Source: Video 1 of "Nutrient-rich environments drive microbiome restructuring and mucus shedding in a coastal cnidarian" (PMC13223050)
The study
The author keeps polyps of the sea anemone Nematostella vectensis in artificial seawater (16‰ salt), either plain (control) or enriched with a complex nutrient source (R2A broth, 0.3 mg/ml) or a protein source (peptone, 0.05 mg/ml), and examines their bacteria, their behaviour and their population growth.

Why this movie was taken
It documents the behaviour of living polyps, in particular what happens at the outer surface of the body column, where a mucus layer covers the ectoderm. Several whole polyps are seen together in one round well against a dark background, in a single panel. It appears to be ordinary colour imaging with no fluorescent marker; the stained samples are cited as other videos. The file has 151 frames. No caption, clock or scale bar is given, so the frame interval, total duration and magnification are unknown. Which medium these polyps are in is not stated; nutrient-enriched seawater is likely but unsure.

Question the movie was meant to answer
How do the polyps behave over the recording, and does anything change at the outer surface of their body column, and if so where?

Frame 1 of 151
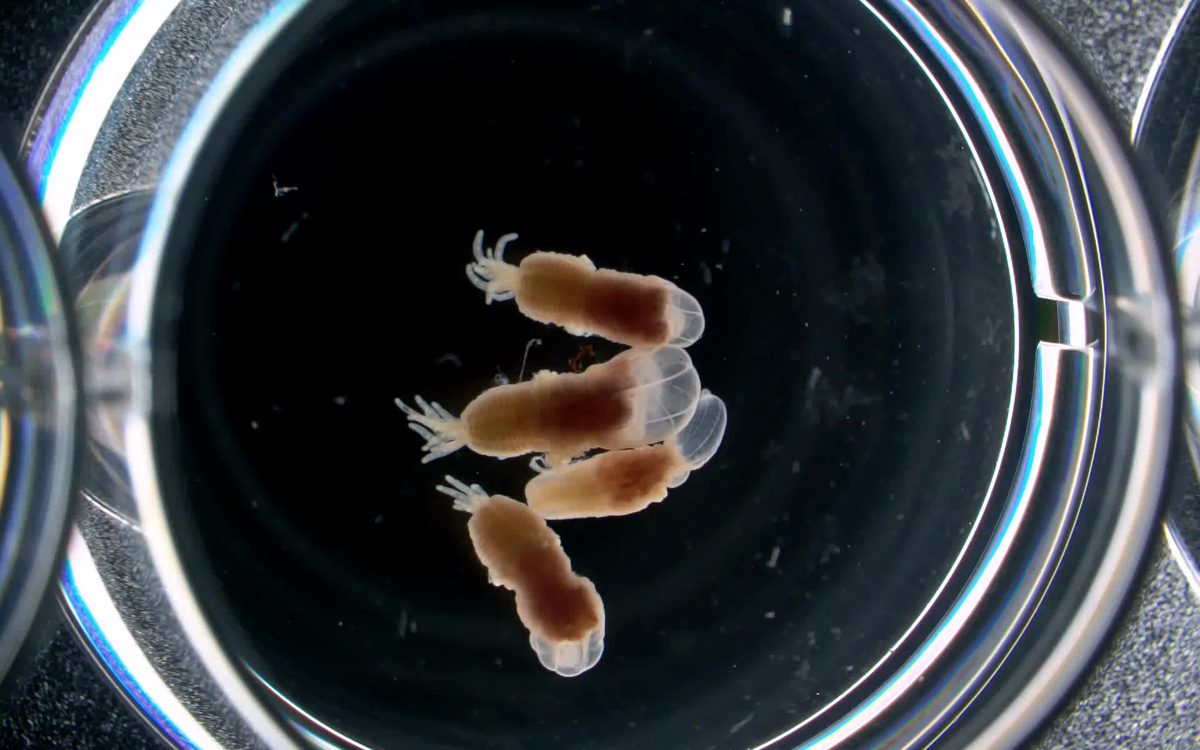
Four *Nematostella* polyps lie unburied in the well, each a two-layered tube with tentacles around the mouth and a rounded foot end, the physa. The water-filled gut cavity serves as a hydrostatic skeleton. Longitudinal muscles in the eight mesenteries shorten the column, and ring muscle of the inner body wall narrows it (PMC4088927) and drives peristalsis. Ectodermal gland cells secrete the mucus that covers the outside, houses bacteria and traps particles. The movie tests whether that coat stays in place as the polyps move.

The polyps now look short and stout, so they are probably partly contracted, with fluid held in the physa. It bulges as a thin, clear dome on which the mesentery insertions show as pale lines. A waist in the polyp farthest from the others may be a band of circular contraction. Three polyps show short tentacle crowns, while the fourth's crown is mostly hidden or drawn in.

The column is opaque, darkest toward the foot, and ends abruptly at the clear physa. Its ragged, pale edges suggest a mucus layer with trapped material, thinner or absent over the physa. On the largest polyp and the one beside its far flank, pale lumps face each other across mid-column, so gathered mucus may already form a collar there. Gut contents, mesenteries or contracted, thickened tissue could darken the column, and one frame cannot show whether the coat moves.

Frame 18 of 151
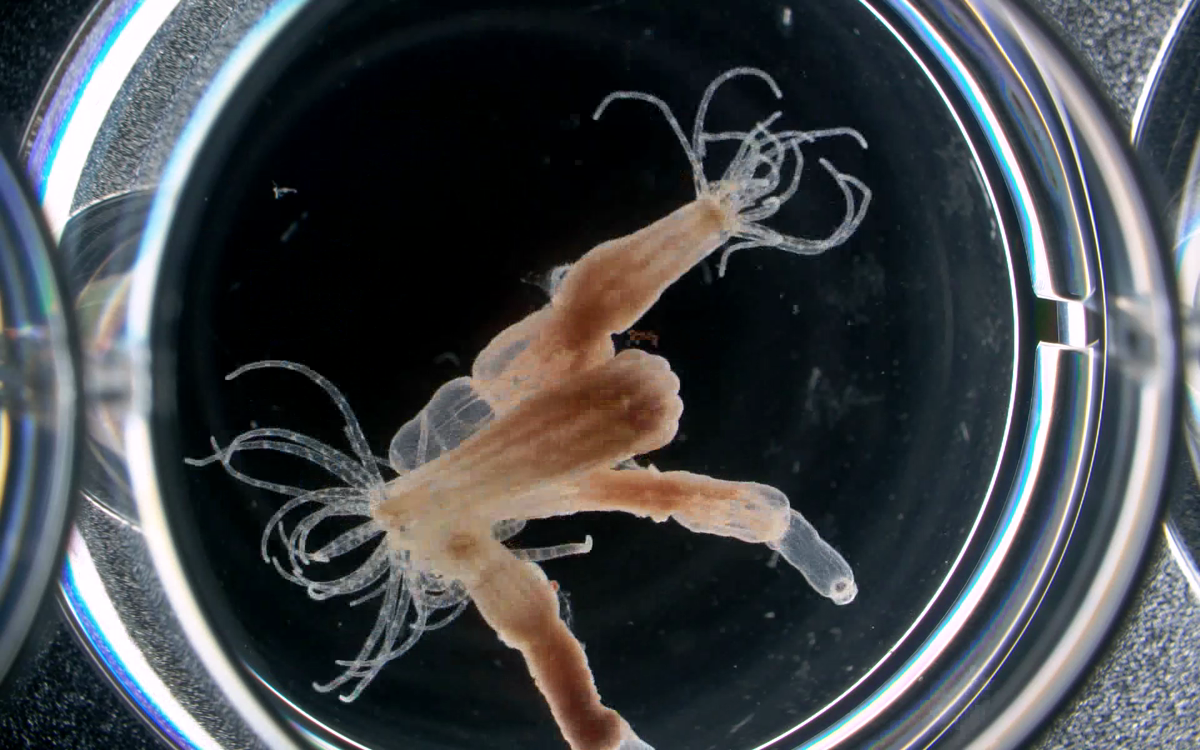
The polyps are relaxing from contraction and extending hydraulically. Their longitudinal muscles probably let go while circular muscles squeeze gut fluid forward, which also fills the hollow tentacles. The largest polyp and the one beside its far flank lengthen first, the small polyp follows, and the fourth, near the well's edge, extends last, so each keeps its own timing. The largest polyp's clear physa becomes lobed and then disappears from view, probably drawn in as fluid leaves it. The small polyp's physa repeatedly narrows, lengthens and rounds at its tip, resembling the peristaltic probing used in burrowing. Another polyp bends at its foot and swings its crown around.

Extension also loosens the surface coat. As the edge polyp's neck stretches, a pale collar stands off its upper column, peeling out as a loop on one flank and a tag on the other, with smooth wall above and ragged wall below. The largest polyp shows a thin band with tags at the same kind of boundary, so its coat is probably parting there too. The material is likely mucus, though body-wall folds could mimic a band.

Stretching pales the columns and reveals lengthwise stripes, probably mesenteries, so the earlier darkness owed much to packed tissue or gut contents. No collar has come off.

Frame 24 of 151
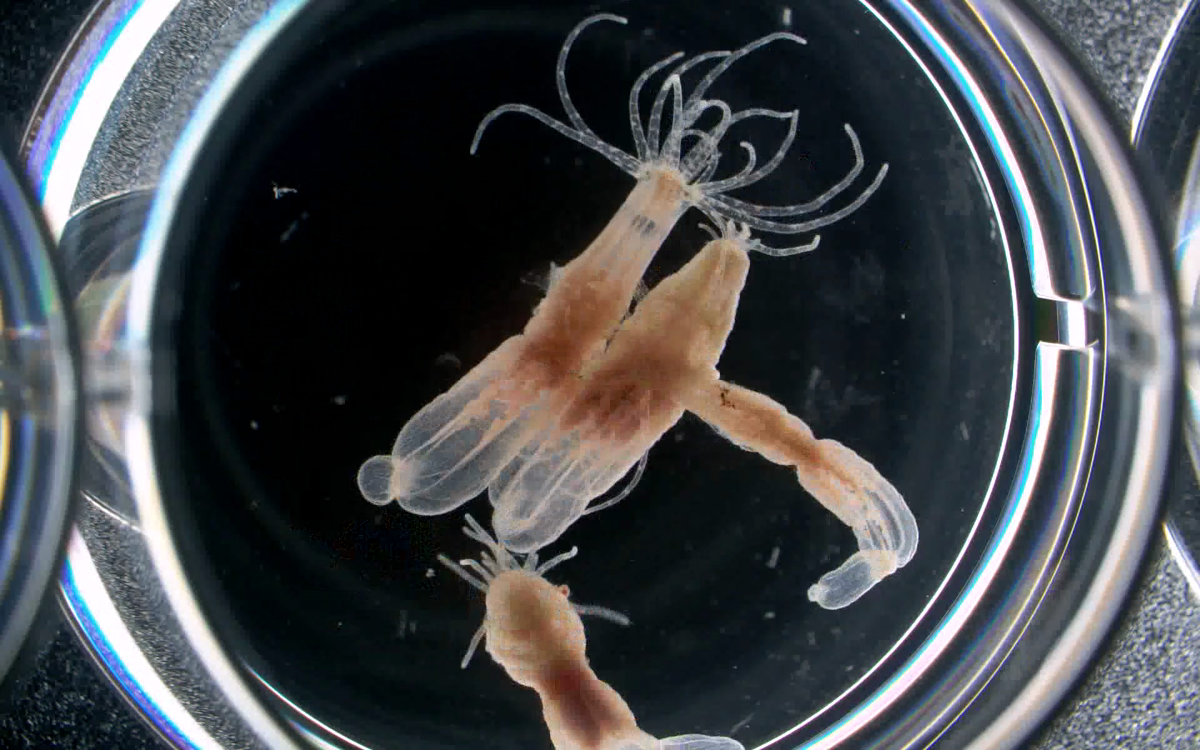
The polyps are alternating between hydraulic extension and contraction while repositioning. The largest polyp shortens to a rounded mass, then reverses end for end within one frame step, probably by bending strongly. Its crown fans out beside its neighbour's, then shrinks as the column becomes conical and the physa swells, consistent with longitudinal muscles shortening the front and fluid moving footward. The clear physa's return supports earlier temporary withdrawal. The polyp near the well's edge abruptly pulls its crown away late on, with a narrow waist.

Circular contractions pinch the small polyp's physa into successive chambers, and the neighbour's physa ends with a pinched-off-looking bulb: peristalsis that in sediment would aid digging.

In the small polyp an opaque core lies inside a clear wall, so much of the colour is internal, probably mesenteries and gut contents. A clear film stands off the neighbour's upper flank and stays almost fixed in the well, so part of its coat has probably come loose and stuck there. A particle marks the edge polyp's collar; crossing bodies partly hide the largest polyp's. A brown clump shifts between polyps, ending against the small one; mucus might hold it, but its origin is unclear.

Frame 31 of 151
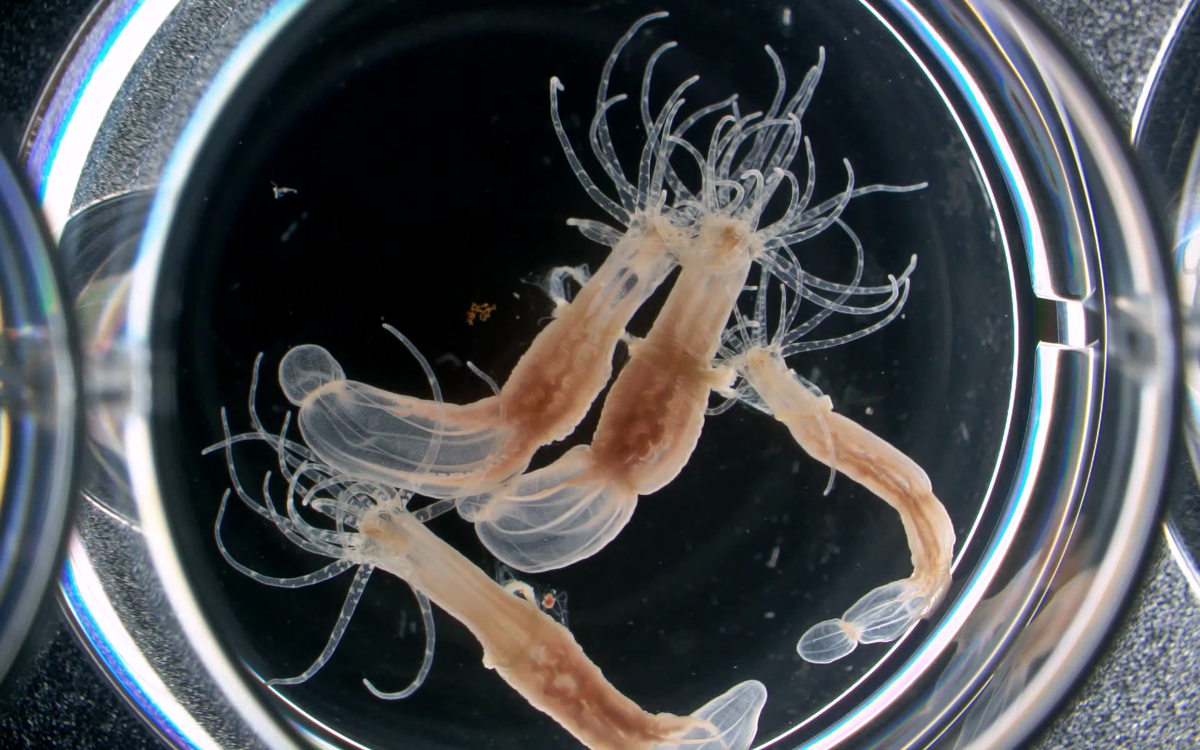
The polyps are extending again, and their loosened coats show as cuffs. The polyp near the well's edge and the largest polyp quickly reopen their crowns, as expected when longitudinal muscles relax and fluid refills column and tentacles. The largest then briefly shortens and bends while its physa balloons, before lengthening again. The neighbour's physa forms a long clear lobe that is pinched down to a small terminal bulb, and the small polyp's stays chambered, so peristalsis continues.

At the surface, the largest polyp's band is again clear at mid-column, with tags projecting from both flanks, smooth wall above and bumpy wall below. One tag hardly shifts in the well as the body bends and lengthens, so the band is probably a loose collar held from outside rather than a body-wall fold. The small polyp has a similar lump below its crown. The edge polyp's collar lifts into an open loop beside a clear film holding a particle, and the film on the neighbour's flank stays where it was.

The brown clump crosses several polyps and ends up free, so lasting mucus attachment now looks unlikely.

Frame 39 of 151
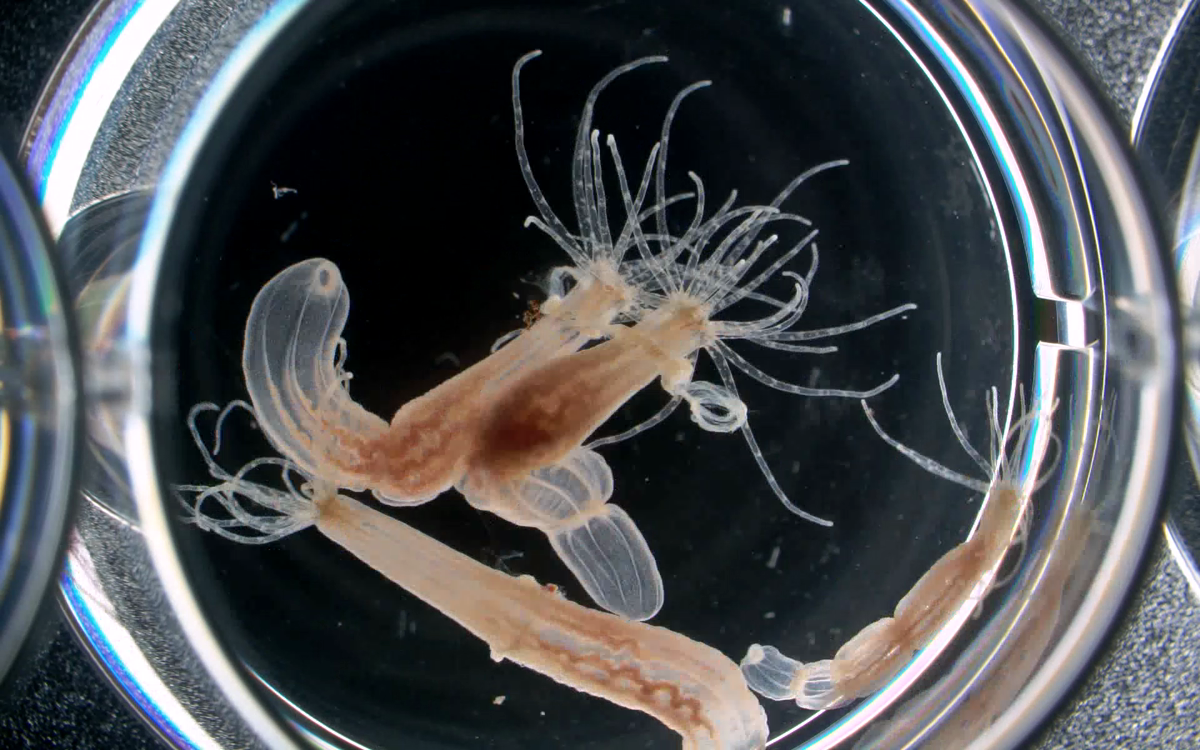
The coats now look like sleeves separating from the column just below the crown. The band on the largest polyp moves from mid-column to close under its tentacles, while its crown draws back toward the band, which shifts little in the well. The polyp is therefore probably backing foot-first through a loosened mucus cuff, so that relative to the body the cuff travels headward.

The small polyp pulls its crown away from the group within one frame step and stretches along the well wall. In the same step the edge polyp's tentacles curl in, then reopen. A clear coiled ring is left where the small polyp's upper column lay, hanging from the largest polyp's cuff. The lump below its crown is no longer evident, so the ring is probably its shed mucus collar, although it may belong to the larger polyp.

Peristalsis continues: the neighbour's terminal bulb swells and shrinks repeatedly, then merges into one lobe, and the largest polyp's physa curls under before re-emerging chambered. The edge polyp elongates, exposing wavy lengthwise bands, probably mesenteries.

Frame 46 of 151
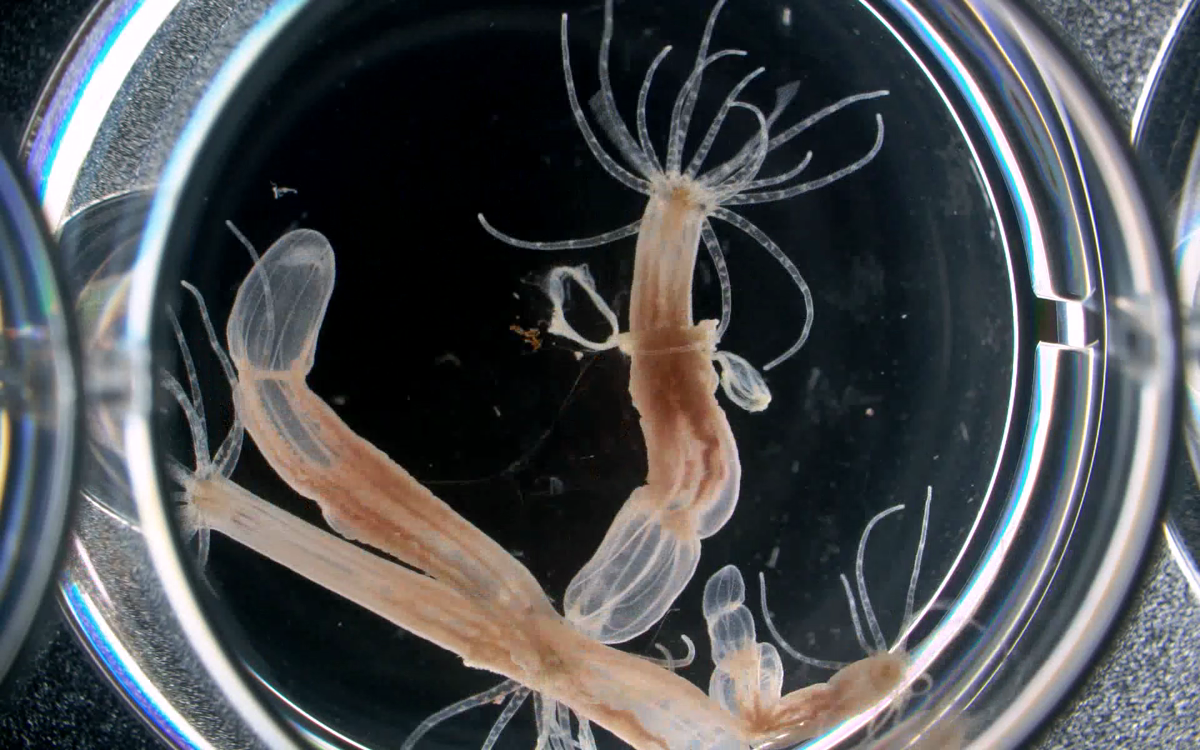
Mucus collars are now being left behind as the polyps move. The neighbour whips its crown away within one frame step, and an empty clear loop remains where its neck lay, knotted to the largest polyp's cuff and trailing fine threads. This repeats the small polyp's exit, so both rings are probably shed mucus collars, stuck together by contact.

The largest polyp extends headward while its cuff stays nearly fixed in the well, so the cuff again sits mid-column, with smooth wall above and ragged coat below. My earlier headward travel was therefore only one phase: the body slides through a loose ring both ways. The anchor is probably the well floor rather than the neighbours, because neither the cuff nor the film beside the loop jumps when the neighbour leaves. The edge polyp's tags also lag as its crown advances, suggesting a similar cuff.

Peristalsis drives the physae: in the largest polyp and its neighbour a constriction runs toward the tip, shrinking the terminal bulb, and the neighbour then starts another at the base. The clear physae show no cuff. The brown clump lies beside the shed loop, so mucus may hold it after all.

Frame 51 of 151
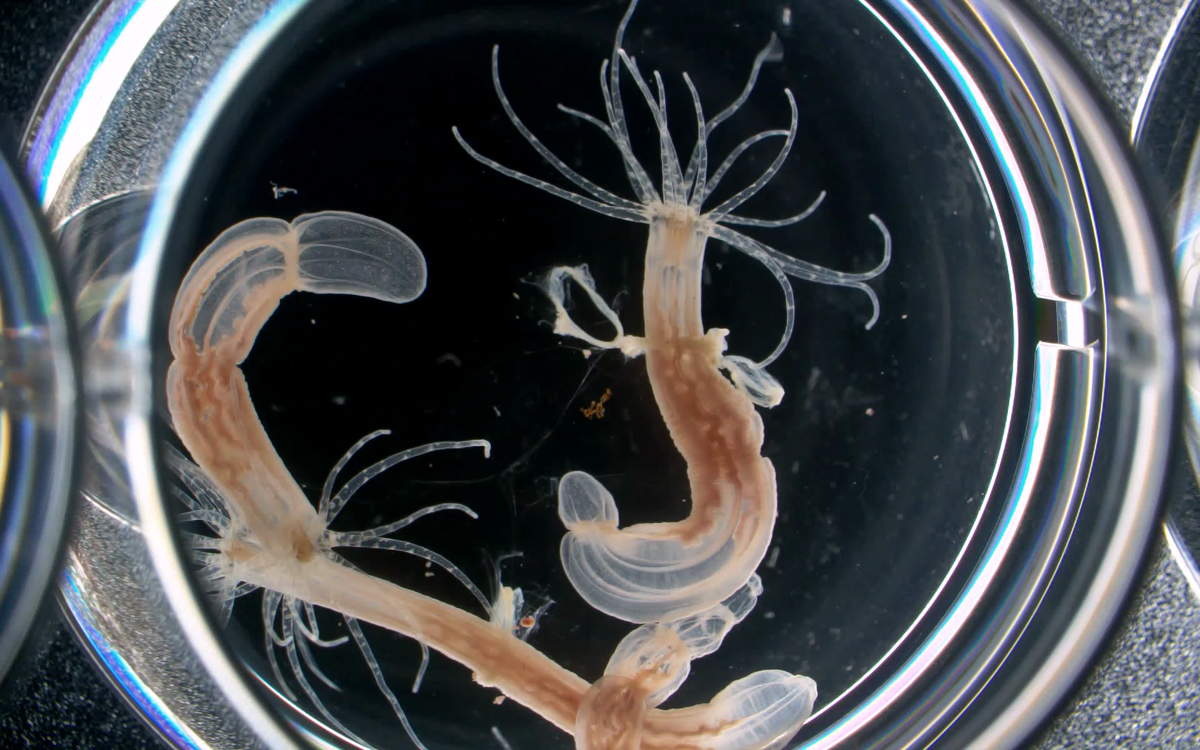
The edge polyp makes a full withdrawal and recovers within two frame steps. Its column shortens to a blunt, tentacle-less stump, then re-extends with its crown back at the well's edge, so longitudinal muscles probably pulled the crown inward before gut fluid refilled it. The neighbour's crown had just swept across this column, so touch may have triggered it, but spontaneous contraction is possible.

A pale, particle-laden clump beside the edge polyp barely moves while the column retracts and re-extends past it. It is probably mucus freed from the body wall, strengthening the case for a cuff here. The largest polyp's cuff also holds its place at the smooth-to-ragged boundary, with both shed loops attached. The brown clump drifts away from its loop, so any mucus tether is loose.

Peristalsis continues: the neighbour's physa pinches off a small tip bulb, then swells into one long lobe, while the largest curls its foot and constricts a terminal bulb. Mesenteries buckle into zigzags as the neighbour's column shortens. The small polyp's tentacles bunch up, and its crown leaves view.

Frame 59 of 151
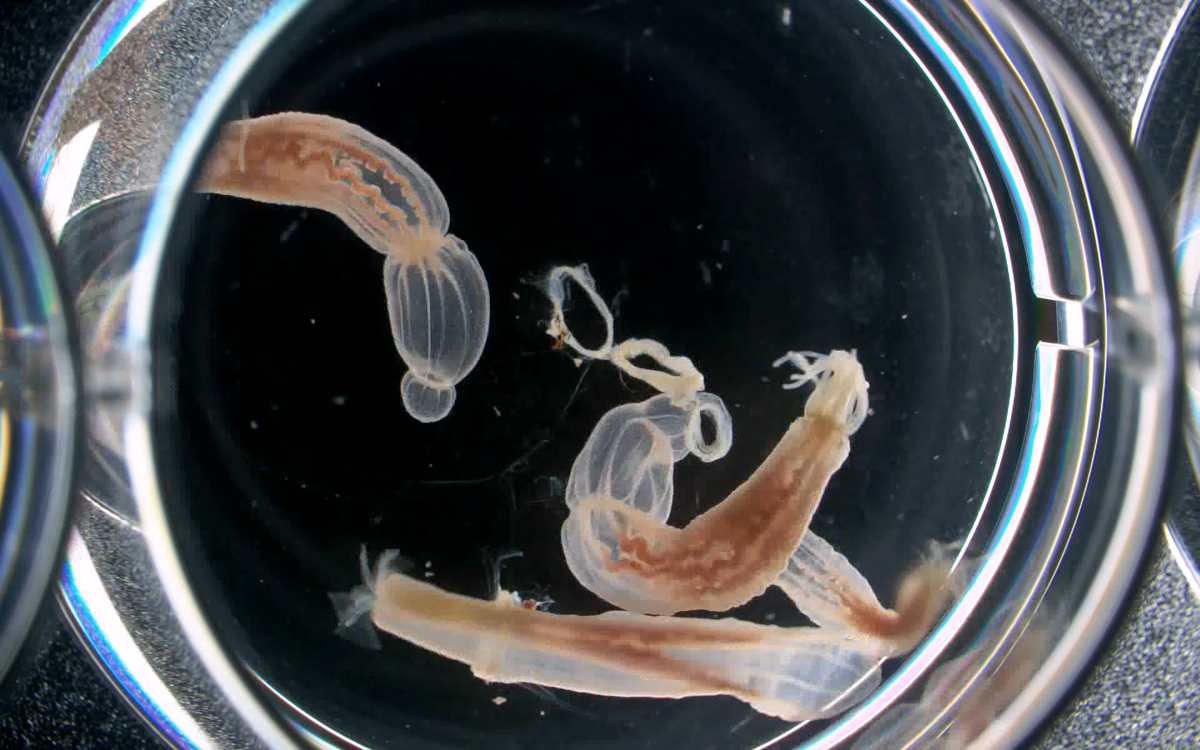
The largest polyp slips out of its mucus cuff. For most of the interval it sways with its crown open and the cuff around its column, then within one frame step it shortens, bunches its tentacles and bends away. An empty loop stays almost where its column had been, linking the two older rings into a chain. Longitudinal contraction probably made the crown narrow enough to slide free, and this strengthens the view that the older rings are shed collars too.

The edge polyp collapses its tentacles in the same step, while its particle-laden clump stays put, and the small polyp whips its front to the opposite side. Three polyps moving at once favours a shared disturbance, though touch also fits for the edge polyp: one of its tentacles had just reached the neighbour's physa tip.

The neighbour's constriction travels tipward, leaving a small terminal bulb, and no cuff shows there. The brown clump moves to the chain just after meeting the largest polyp's tentacle, so a sticky tentacle may have dragged it. The small polyp had reversed early on, its crown opening beside the edge polyp before being hidden.

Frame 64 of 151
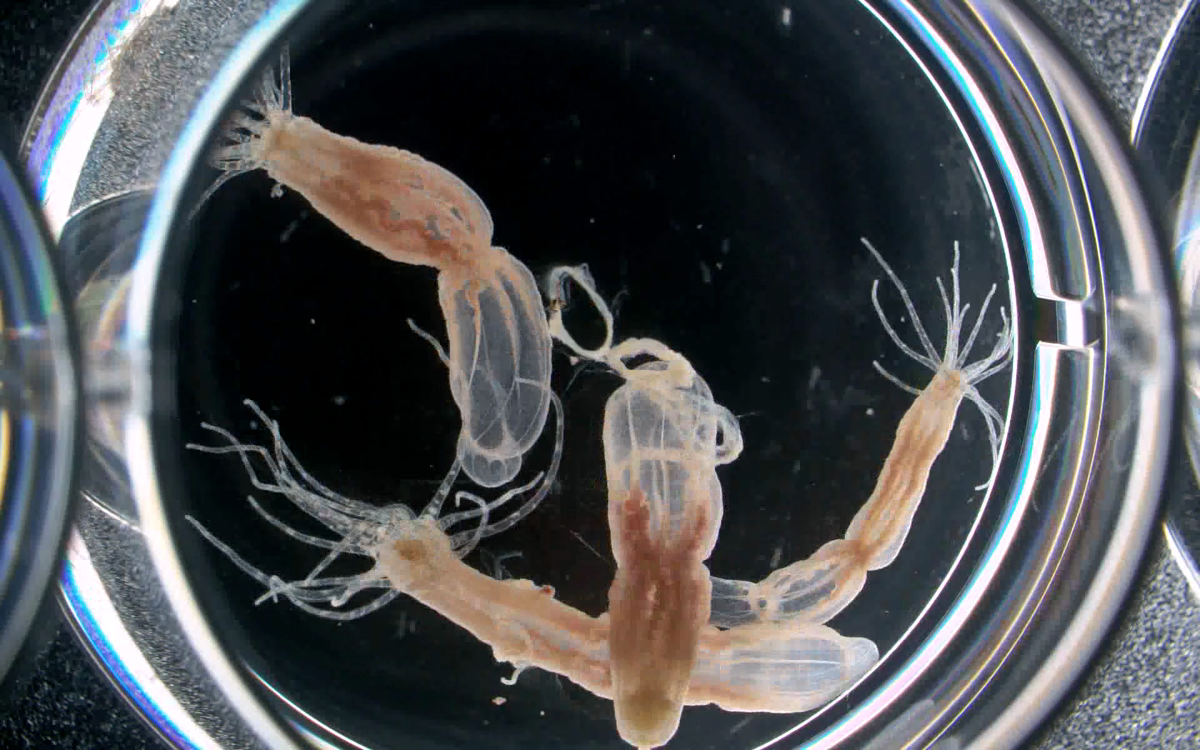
The polyps now divide between feeding-ready extension and withdrawal, while the shed mucus stays put. The edge polyp reinflates its crown within one frame step; its tentacles then repeatedly reach and finally flank the neighbour's physa without collapsing, weakening my idea that such contact triggered its earlier withdrawal. Its column then shortens, bringing the crown closer to the nearly stationary clump, and a tag curls from the opposite flank, which supports a cuff encircling it.

The largest polyp swings across the edge polyp, then draws in its tentacles until its front is a blunt stump. Its physa, still crossed by constrictions, lies against the collar chain, which barely moves and holds no column. The brown clump stays with the chain, so mucus may be retaining it.

The small polyp reopens its crown and extends, with waists now pinching the opaque column as well as the physa. The neighbour's physa regrows a large bulb, then elongates, and column shortening brings its open crown into view.

